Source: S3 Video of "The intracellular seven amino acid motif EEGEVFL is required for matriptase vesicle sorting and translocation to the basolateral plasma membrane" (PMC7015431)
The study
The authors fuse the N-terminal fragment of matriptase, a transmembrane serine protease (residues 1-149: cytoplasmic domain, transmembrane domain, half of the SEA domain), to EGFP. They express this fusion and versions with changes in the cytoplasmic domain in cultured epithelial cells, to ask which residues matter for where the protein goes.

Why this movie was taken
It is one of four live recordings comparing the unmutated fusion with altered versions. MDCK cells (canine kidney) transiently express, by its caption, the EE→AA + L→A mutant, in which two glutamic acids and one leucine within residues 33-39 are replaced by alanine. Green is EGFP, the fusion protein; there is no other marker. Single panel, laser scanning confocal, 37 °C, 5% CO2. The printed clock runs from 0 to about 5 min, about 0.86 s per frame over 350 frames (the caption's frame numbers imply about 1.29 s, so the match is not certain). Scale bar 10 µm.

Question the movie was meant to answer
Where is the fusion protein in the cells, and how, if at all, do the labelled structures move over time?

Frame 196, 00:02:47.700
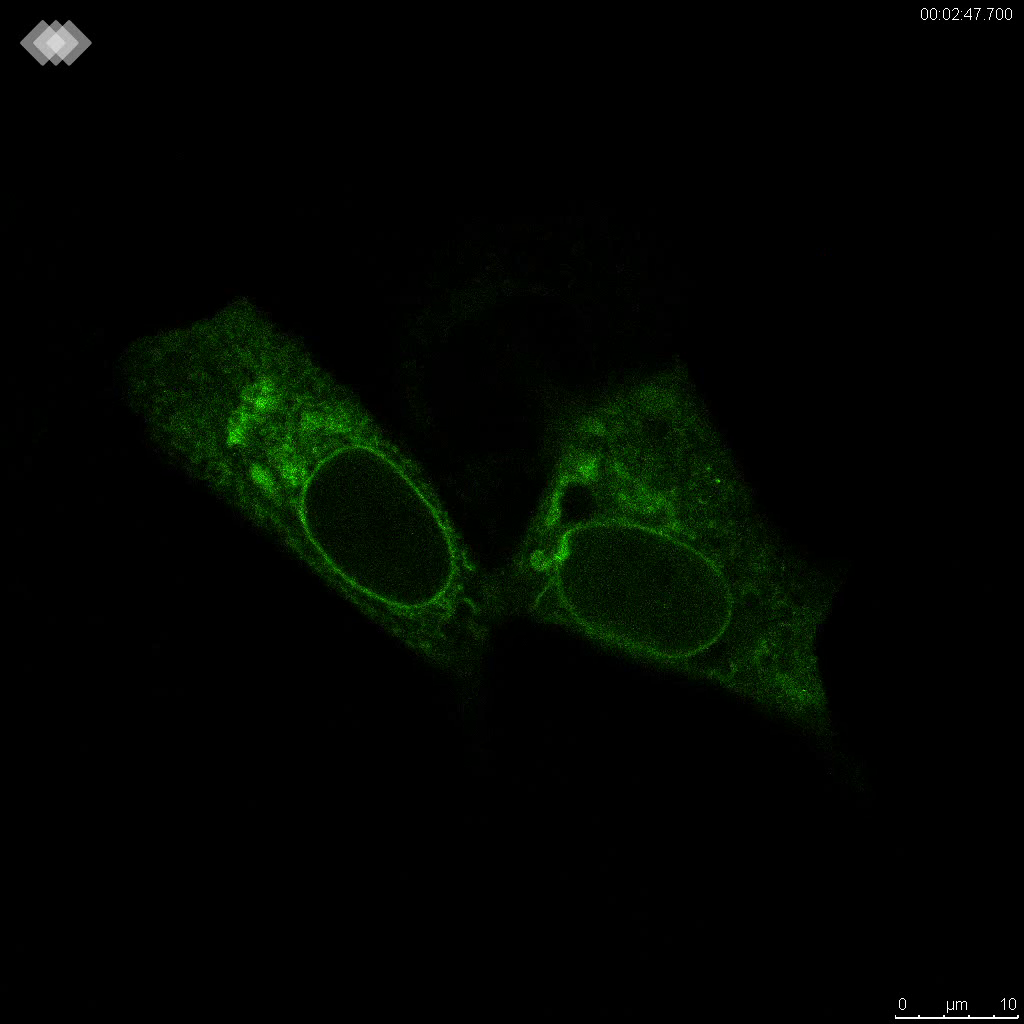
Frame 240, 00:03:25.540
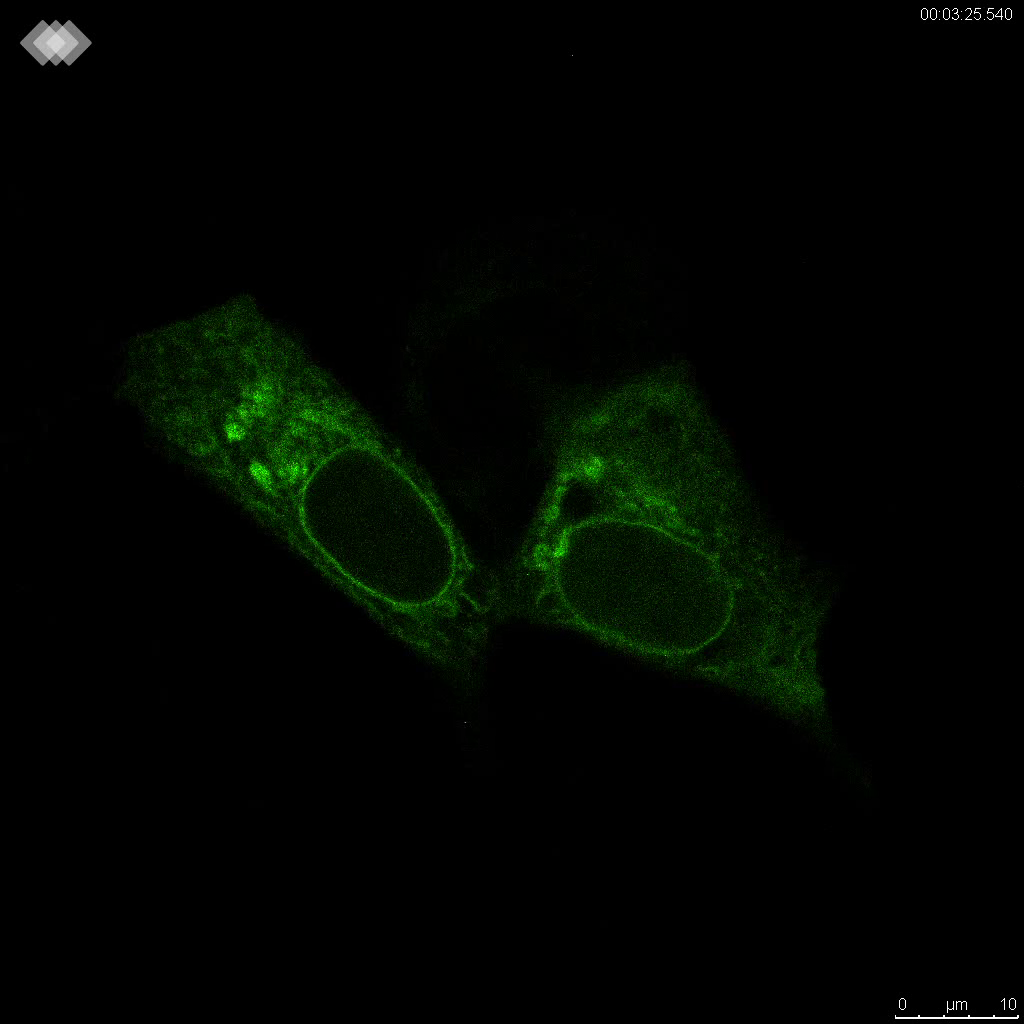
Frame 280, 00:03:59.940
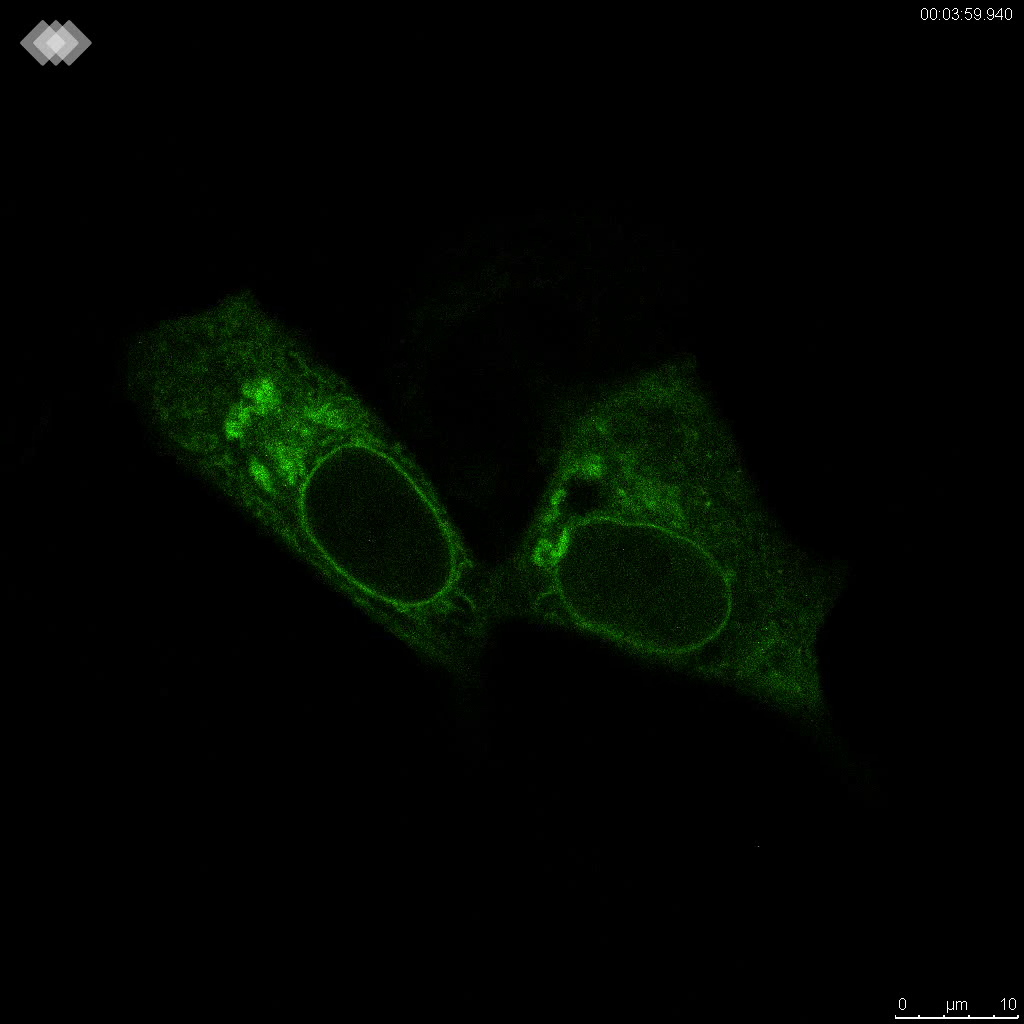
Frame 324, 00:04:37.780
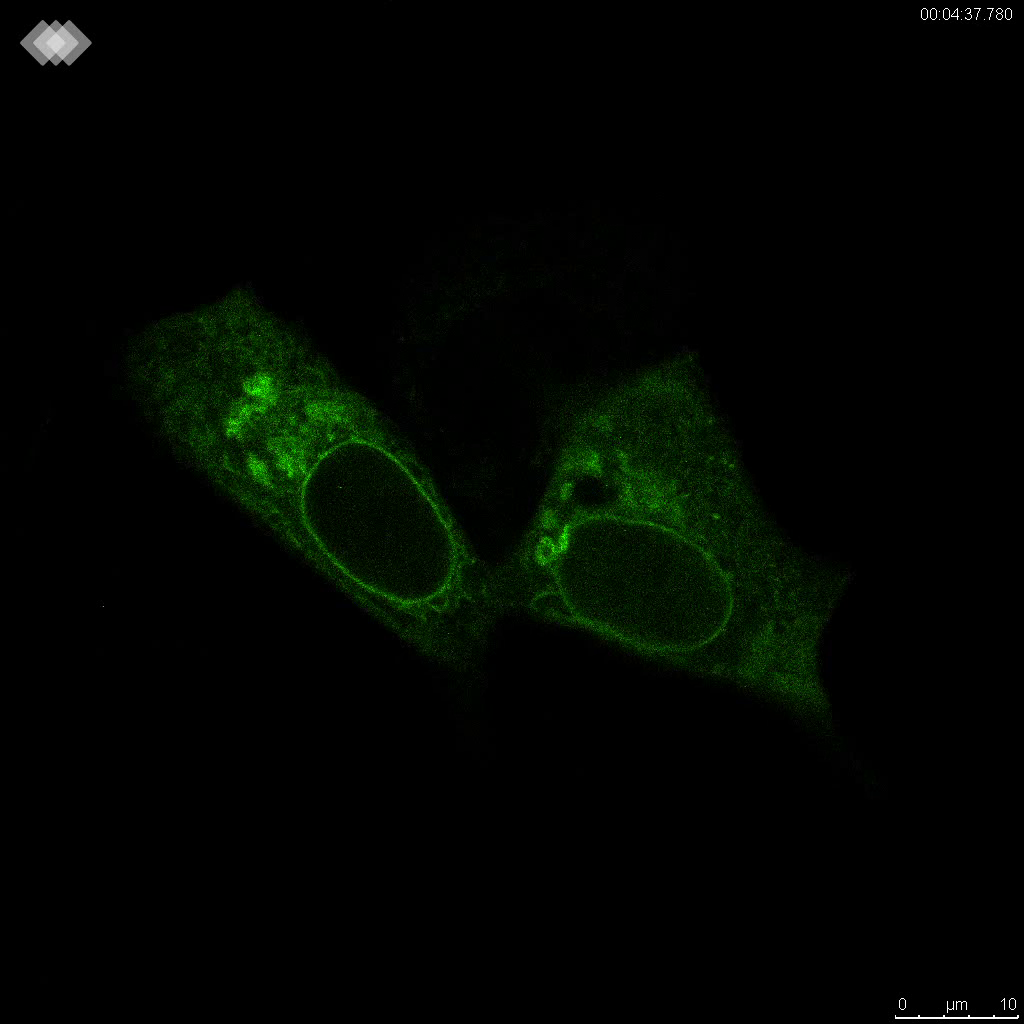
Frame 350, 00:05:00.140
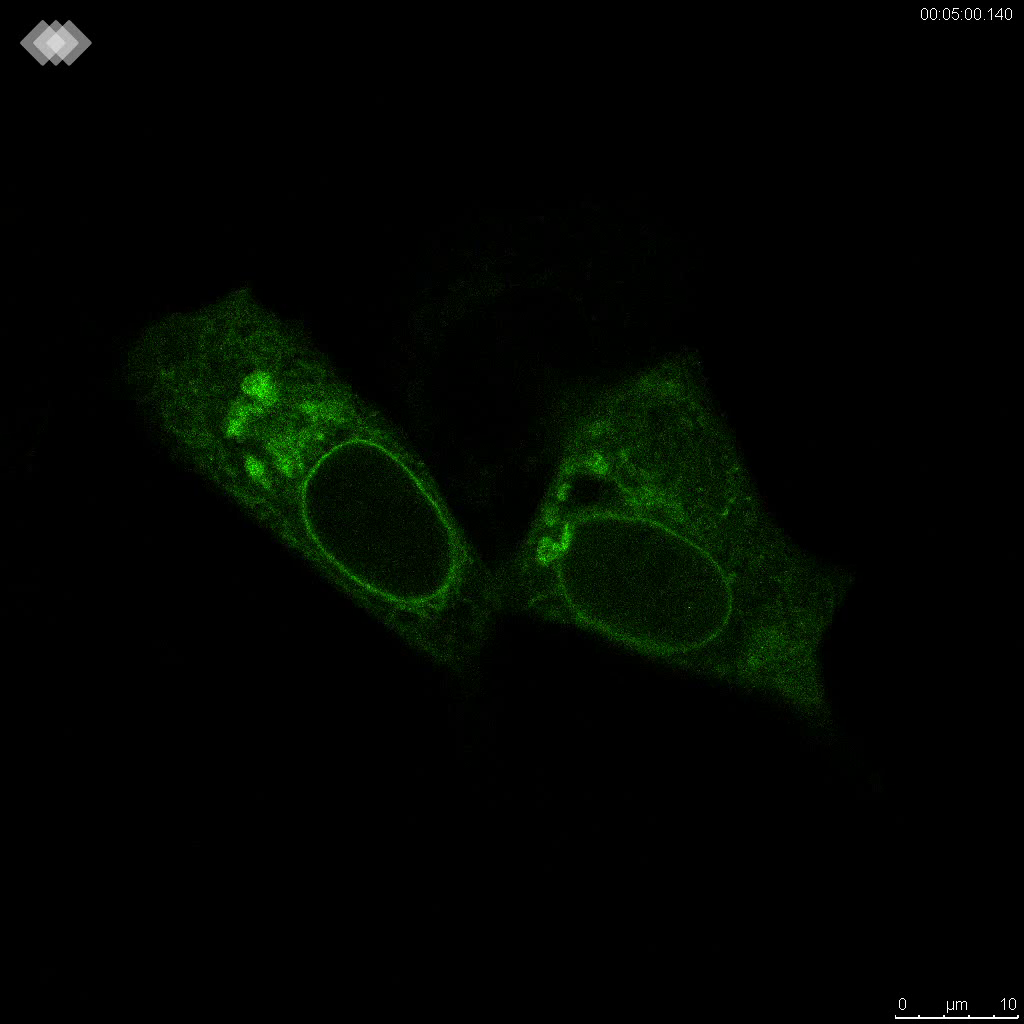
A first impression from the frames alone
Membrane on the nuclear envelope hooks, closes, opens to a C and closes again into a lasting tethered ring. Seen: a branch from the thick element on the nuclear envelope hooks, rounds up by about 2:48, becomes a C from about 3:00 to 3:30, then holds a ring with a dark centre (rim about 1.3 µm) to the end, always touching the same base. Known: ordinary ER three-way loops tend to slide and close within seconds to tens of seconds, and overexpressed ER membrane proteins can build whorls. Inference: this may be an early, flexible whorl or curled sheet growing from the outer nuclear membrane, caught while forming. The base may be an anchor such as a microtubule contact or a stacked-ER seed. Neither the paper's question nor the background predicts it.

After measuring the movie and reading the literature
Bright membrane beside nucleus becomes a lasting ring
In one cell, a bright arm of fluorescent membrane touching the nucleus rounds up within about four seconds, shows a C shape and then stays a ring about 1.3 to 1.5 µm across; which organelle it is, and whether it curls or merely turns, cannot be told from one colour and one focal plane.

What could not be tested comes first: with one colour and one focal plane there is no test of organelle identity, of continuity with the nuclear envelope, or of curling against turning. What is seen is one event in one of two labelled cells; three other movies, inspected only as samples, showed none.

An arm beside the nuclear pole, already there in the first frames, sharpens to a hook, rounds up, shows a C and becomes a ring touching the same bright base. Rounding takes about four frames: the long axis falls from 2.52 to 1.86 µm, the short axis rises from 1.31 to 1.79 µm and signal rises 8%. The reader's first complete closure is not confirmed: the gap then measures 60-110 degrees. The final ring, from about frame 263-269, is closed to 0-10 degrees and mostly 1.3-1.5 µm across. Blank nucleus gives no such score, and duplicates, saturation, bleaching or a large focus jump do not explain it.

My leading inference, about 50%, is Golgi-like membrane that turns or curls beside the nucleus. The patch changes from face-on-looking to an edge-on line just before the ring, the first round body is only weakly hollow, and compact juxtanuclear bodies occur in both mutant movies. Several measurements do not favour it. Arm/ring signal doubles between frames 166 and 271, as inflow or growth would give; nuclear areas stay constant, so any tilt is local; and the base overlaps the envelope with no gap.

A whorl on the outer nuclear membrane therefore remains, at about 20%. Its weakness is tag topology: EGFP follows residue 149 of a type II protein and should be lumenal, whereas with Langerin a cytosolic tag was what stacked ER membranes. Dynamic OSER not requiring GFP pairing is the nearest opened precedent.

The paper reports perinuclear accumulation and ER/Golgi retention, not rings; its reviewer noted location was unresolved. Fig 6 covers an earlier window. By eye, Fig 6D, labelled 33-39Del, shows the S3 cells and Fig 6C matches rotated S4, so labels appear swapped and no claim specific to one mutant is safe.

A Golgi and an ER marker in fast z-stacks, with photobleaching of the ring, would decide. Golgi marker in a cup-shaped ring supports my reading; ER marker with rapid exchange with the envelope overturns it.

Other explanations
(a) ER whorl/OSER or stacked sheet starting at the outer nuclear membrane: about 22%. For: envelope is labelled, base overlies it, base ~3x envelope as a stack would be, arm/ring signal roughly doubles between frames 166 and 271. Against: EGFP follows residue 149 of a type II protein, so should be lumenal (inference from construct), while the GFP zipper acts on the cytosolic face; in Langerin, also type II, cytosolic YFP made OSER and A206K nearly abolished it. GFP-independent, dynamic OSER is published, so not excluded.
(b) Ordinary ER sheet curling or looping: about 13%. For: a thin branch on the envelope just below bends and loops. Against: ring rim ~115 versus envelope ~62.
(c) Separate endosome, lysosome or autophagosome against the base: about 10%. For: ring with dark centre, another ring nearby. Against: visible hook stage, bridge 80 or above.
(d) Noise, compression, duplicates, global focus jump: under 3%.

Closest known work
Nearest opened: PMC8430881 (passages). Plant HMGR-GFP OSER is flexible, includes a nuclear OSER that can briefly separate from the envelope, and alternates between ovoid and spherical. Same: live, shape-changing bright membrane at the nuclear envelope. Differs: plant cells, another protein, ER identity established by EM, no hook-C-ring sequence in passages read. Left as new: at most the one hook-to-C-to-ring sequence in a mammalian cell, organelle unidentified.
PMC3618057 (opened): type II Langerin; cytosolic YFP forms OSER, A206K nearly abolishes it; bears on tag topology, not ring closure.
PMC5462544 (opened): Golgi cisternae change from flat to curled after short-chain ceramide; similar geometry if ours is Golgi, but drug-induced and seen in fixed cells/EM and a model.
Search abstracts only: PMC6294550 (Golgi ministacks as disks, inner rings and rims); PMC8026990 (ER whorls in stress); PMC2737311 (calnexin OSER not explained by GFP dimerisation). The search covers open titles/abstracts only, so absence of a match is weak evidence.

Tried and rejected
The wide automatic ring search latched on the dark gap beside the arm before frame 209 and its box for the older ring caught a neighbouring hole, so that older ring is reported from images only. The tracked fit jumps at frames 236 and 248-257 and is unsettled at 197-206; those gap directions are not interpreted. Envelope-offset fit gave impossible inside-nucleus values at the flattened pole and is only taken to mean overlap within resolution. Skeleton length was unstable. Nuclear radius from a fixed centre fell with drift and was replaced by fitted areas. An earlier claim that the event is rearrangement and not growth was narrowed to frames 193-197 because signal doubles over the longer window. A curled body in cell 1 near frame 289 is an impression without measurement and is not counted as a repeat.

